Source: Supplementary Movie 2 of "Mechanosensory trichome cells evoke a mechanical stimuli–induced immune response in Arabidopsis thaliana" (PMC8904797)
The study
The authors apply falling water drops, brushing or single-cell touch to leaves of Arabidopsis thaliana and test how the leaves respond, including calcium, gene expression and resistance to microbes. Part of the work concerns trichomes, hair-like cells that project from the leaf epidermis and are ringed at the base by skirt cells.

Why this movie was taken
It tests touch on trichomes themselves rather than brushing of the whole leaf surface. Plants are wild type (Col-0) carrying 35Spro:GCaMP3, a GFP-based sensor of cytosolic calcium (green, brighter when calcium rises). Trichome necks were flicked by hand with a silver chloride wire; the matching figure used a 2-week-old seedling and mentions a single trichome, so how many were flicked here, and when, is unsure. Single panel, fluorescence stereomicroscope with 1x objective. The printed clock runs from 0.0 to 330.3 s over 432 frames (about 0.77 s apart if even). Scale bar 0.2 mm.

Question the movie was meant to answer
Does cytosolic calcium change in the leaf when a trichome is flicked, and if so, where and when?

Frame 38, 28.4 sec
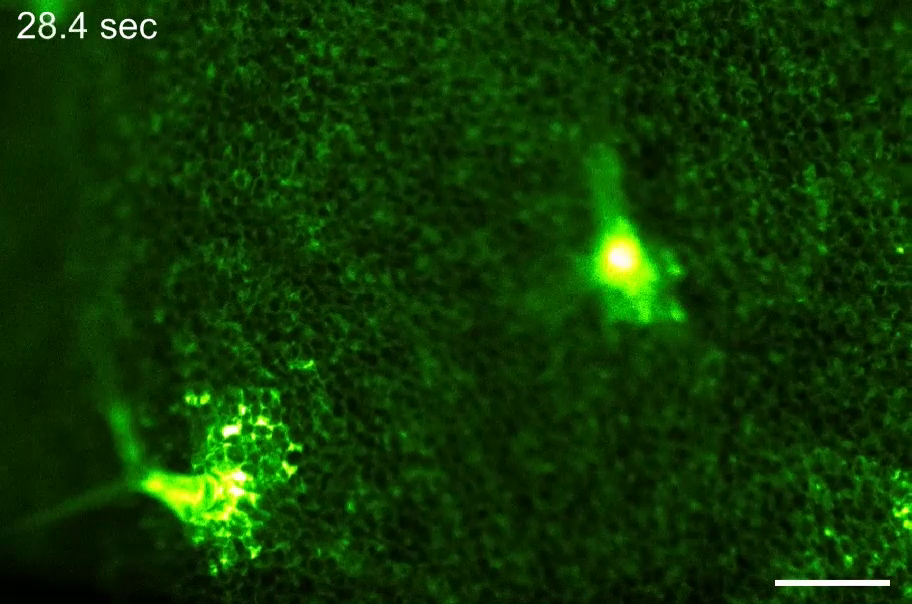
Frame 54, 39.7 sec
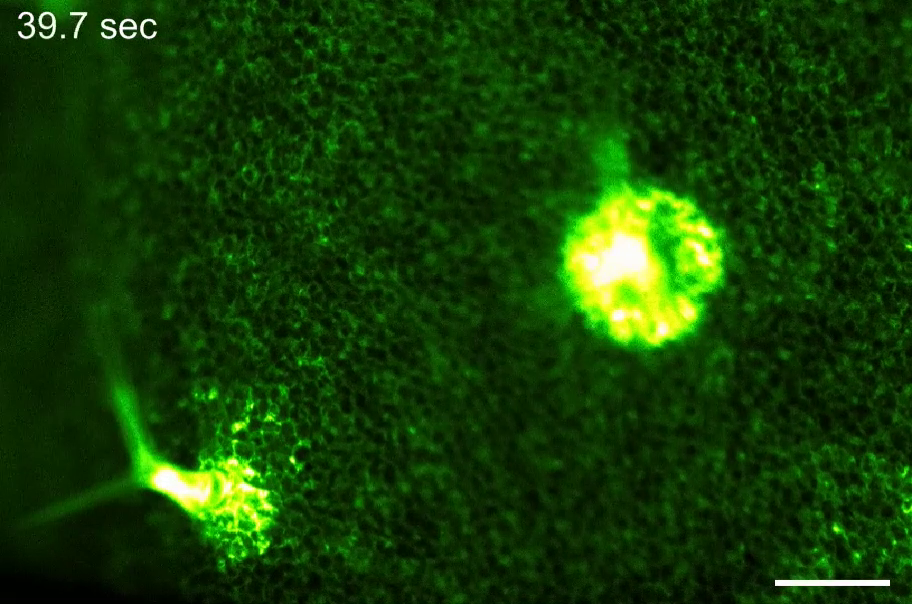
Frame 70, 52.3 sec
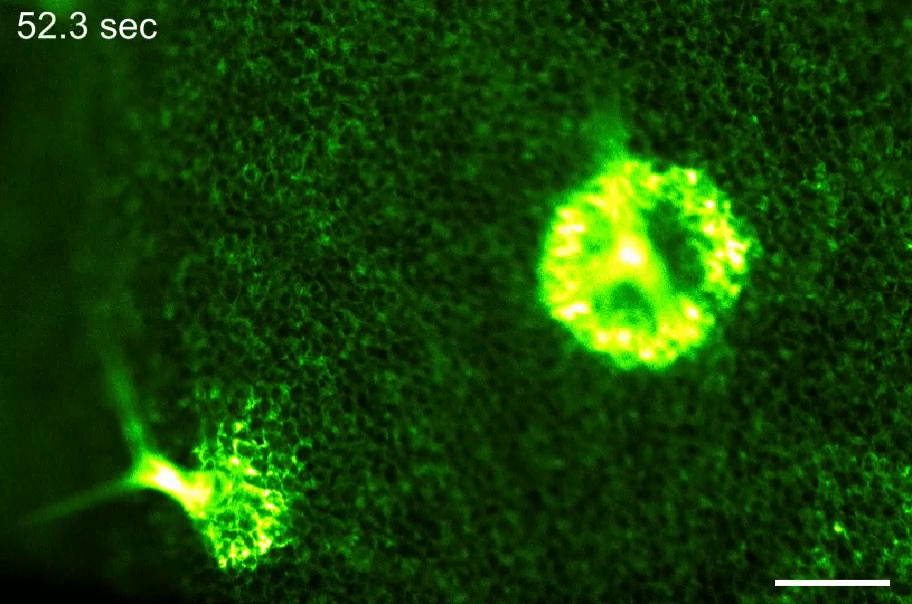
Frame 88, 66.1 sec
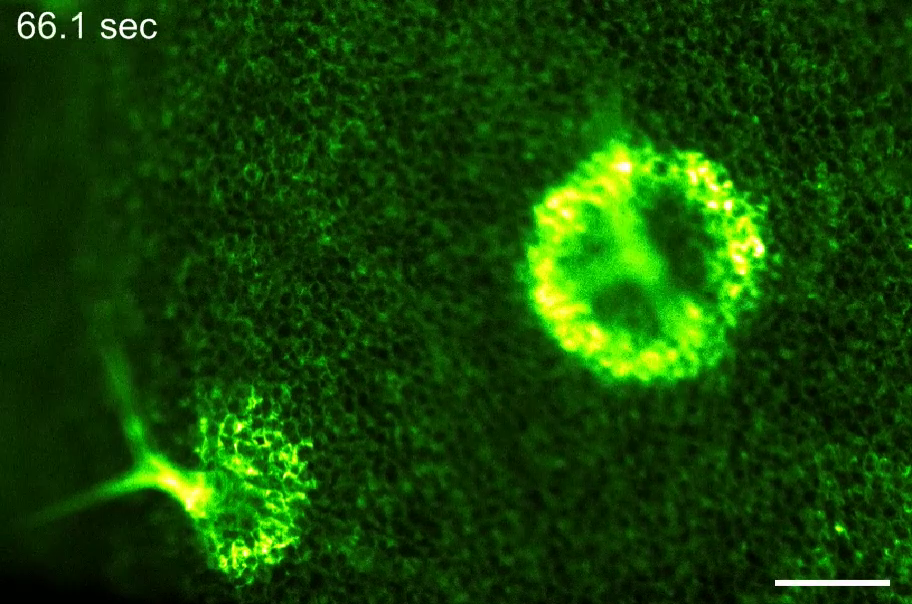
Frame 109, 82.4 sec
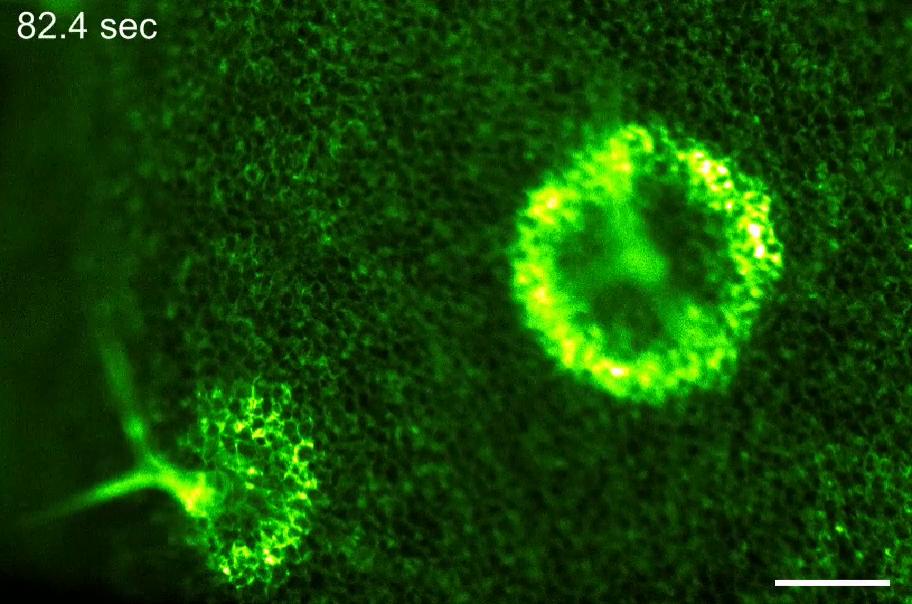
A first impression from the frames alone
One branch of a single giant cell stays dim while the rest responds, then fills slowly toward its tip. Frames: at 28–46 s the stalk, foot and upright branch brighten while the outward branch of the same cell stays dim. Brightness then travels along that branch from its junction, passing about halfway by 99 s and reaching the tip near 209 s (about 1.2 µm/s by the notes). Meanwhile the stalk and upright branch dim. Established: a trichome is one cell with continuous cytoplasm, and its large vacuole confines cytoplasm to a thin layer. Inference: calcium may be compartmentalised by branch, with slow release or buffered diffusion along it. Alternatively, streaming may carry sensor-bearing cytoplasm or altered vacuole shape into the branch after bending. A wave moving away from the leaf, long after the base fired, is not explained by the background.

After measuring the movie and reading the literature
Touched leaf hair fills slowly toward branch tips
After a leaf hair, which is a single giant cell, is flicked, its base lights up with a calcium-sensor signal within seconds, but brightness takes one to three minutes to creep outward along its branches (clear in 4 of 5 branches measured, in 2 hairs).

First, what could not be tested: no inert marker, ratiometric sensor, drug or chosen-branch flick is available, so the cause of the pattern is inferred.

What is seen: an Arabidopsis leaf hair is one cell with a stalk and several branches. After the flick, the marginal hair's foot and stalk are bright as soon as the leaf is back in view, while the branch pointing off the leaf is nearly unchanged. Brightness then moves out along it in one clean front, half-maximum at 52 um by 55 s, 122 um by 97 s and 209-243 um by 168-177 s, averaging 1.4 um/s and slowing. It peaks at about 6-8 times rest and then falls. Lines beside the branch show no front, and position and width do not suggest tilting into focus.

The contrast between branches needs correcting. The upright branch's lower part fires at once and partly dims, but its outer part also fills late and in order. Movie 3, a second hair, shows two more clear cases and one irregular: the lower branch's front stalls near 70 um and its outer part hardly responds. The count is 4 of 5 branches clearly, in 2 of 2 hairs. Movies 1 and 4 cannot resolve branches.

What carries the signal is open. Passive spread of calcium from the lit stalk, helped by streaming, is the simplest account and fits the main branch, but diffusion and drift fit about equally and two branch fits failed. Against a single early pulse merely spreading, the summed signal of the measured parts of the Movie 3 hair rises from 20 to 200 s and its stalk does not dim. That leaves room for prolonged supply from the base or release along the branch. The same sums count against pure movement of sensor between measured parts. Left unexplained is a dip below baseline ahead of the front in one branch.

The source paper reports the base response and the leaf wave at 1.0 um/s. Fig. 4g shows the early inequality between branches, without comment, and ends at 50 s. Slow filling was not found in the text passages, review file or supplement captions read. The nearest opened paper, PMC10511701, measures stalk and base at fixed points. New here is the ordered, minutes-long filling of branches. Zhou 2017 was not opened.

Decisive tests: an inert co-marker or ratiometric sensor, actin inhibition, and flicking one named branch.

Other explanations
(1) Regenerative or prolonged local release along the branch, about 25%. For: rise stays 6-8 fold to ~209 um; summed trichome signal keeps growing. Against: slowing, stalling in one branch.
(2) Ligand spreading along the hair's wall and opening channels, about 10%. For: the leaf ring in the same movie also slows, 155 um at 40 s, 303 um at 120 s, 398 um at 251 s (later points near the analysis limit). Against: branches off one junction start very unequally in Movie 3.
(3) Sensor-bearing cytoplasm refilling branches with no calcium change, about 10%. For: moving bodies. Against: measured parts do not lose what branches gain (main outward sum 3,165 to 13,760 while upright also rises, 6,247 to ~12,000; Movie 3 stalk steady); brightness later falls behind the front; texture in Movie 3 upper-left stays put, correlation 0.93-0.96 at zero shift, though compression can freeze texture.
(4) Focus, tilt, glare, scaling, about 3%: off-branch controls, position and width speak against it.
(5) True barriers between branches, about 2%: both main-movie branches fill onward from lit regions.

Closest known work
Nearest opened: PMC10511701 (passages; its movies not viewed): touch raises GCaMP3 in the trichome stalk within 30 s, then base and surrounding cells; cites earlier stalk and base oscillations. Same cell and stimulus; passages read measure fixed positions. New here: ordered, minutes-long filling along branches.
PMC8904797 (source, opened): same movies; base and leaf rings only.
PMC9586480 (passages): trichome bending triggers slowing leaf waves; glutamate front D 116 um2/s. Similar slowing, but between leaf cells.
Zhou et al. 2017 (skirt-cell oscillations after trichome touch): known only through checks, not opened; it could mention branch kinetics.
PMC4690613 (abstract): streaming and mixing in Nitella; background only.

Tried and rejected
Tested and rejected for the main outward branch: focus/tilt, drift, glare, duplicated frames. Separating diffusion from drift: not decisive; fits failed for main upright and Movie 3 upper-left. Texture tracking: limited by compression blocks. Central trichome's upward branch: swamped by the ring. Movies 1 and 4: unresolved. My first draft said filling repeats in all three Movie 3 branches and that the stalk recovers meanwhile; a check narrows the first to 2 clear plus 1 irregular and contradicts the second in Movie 3.

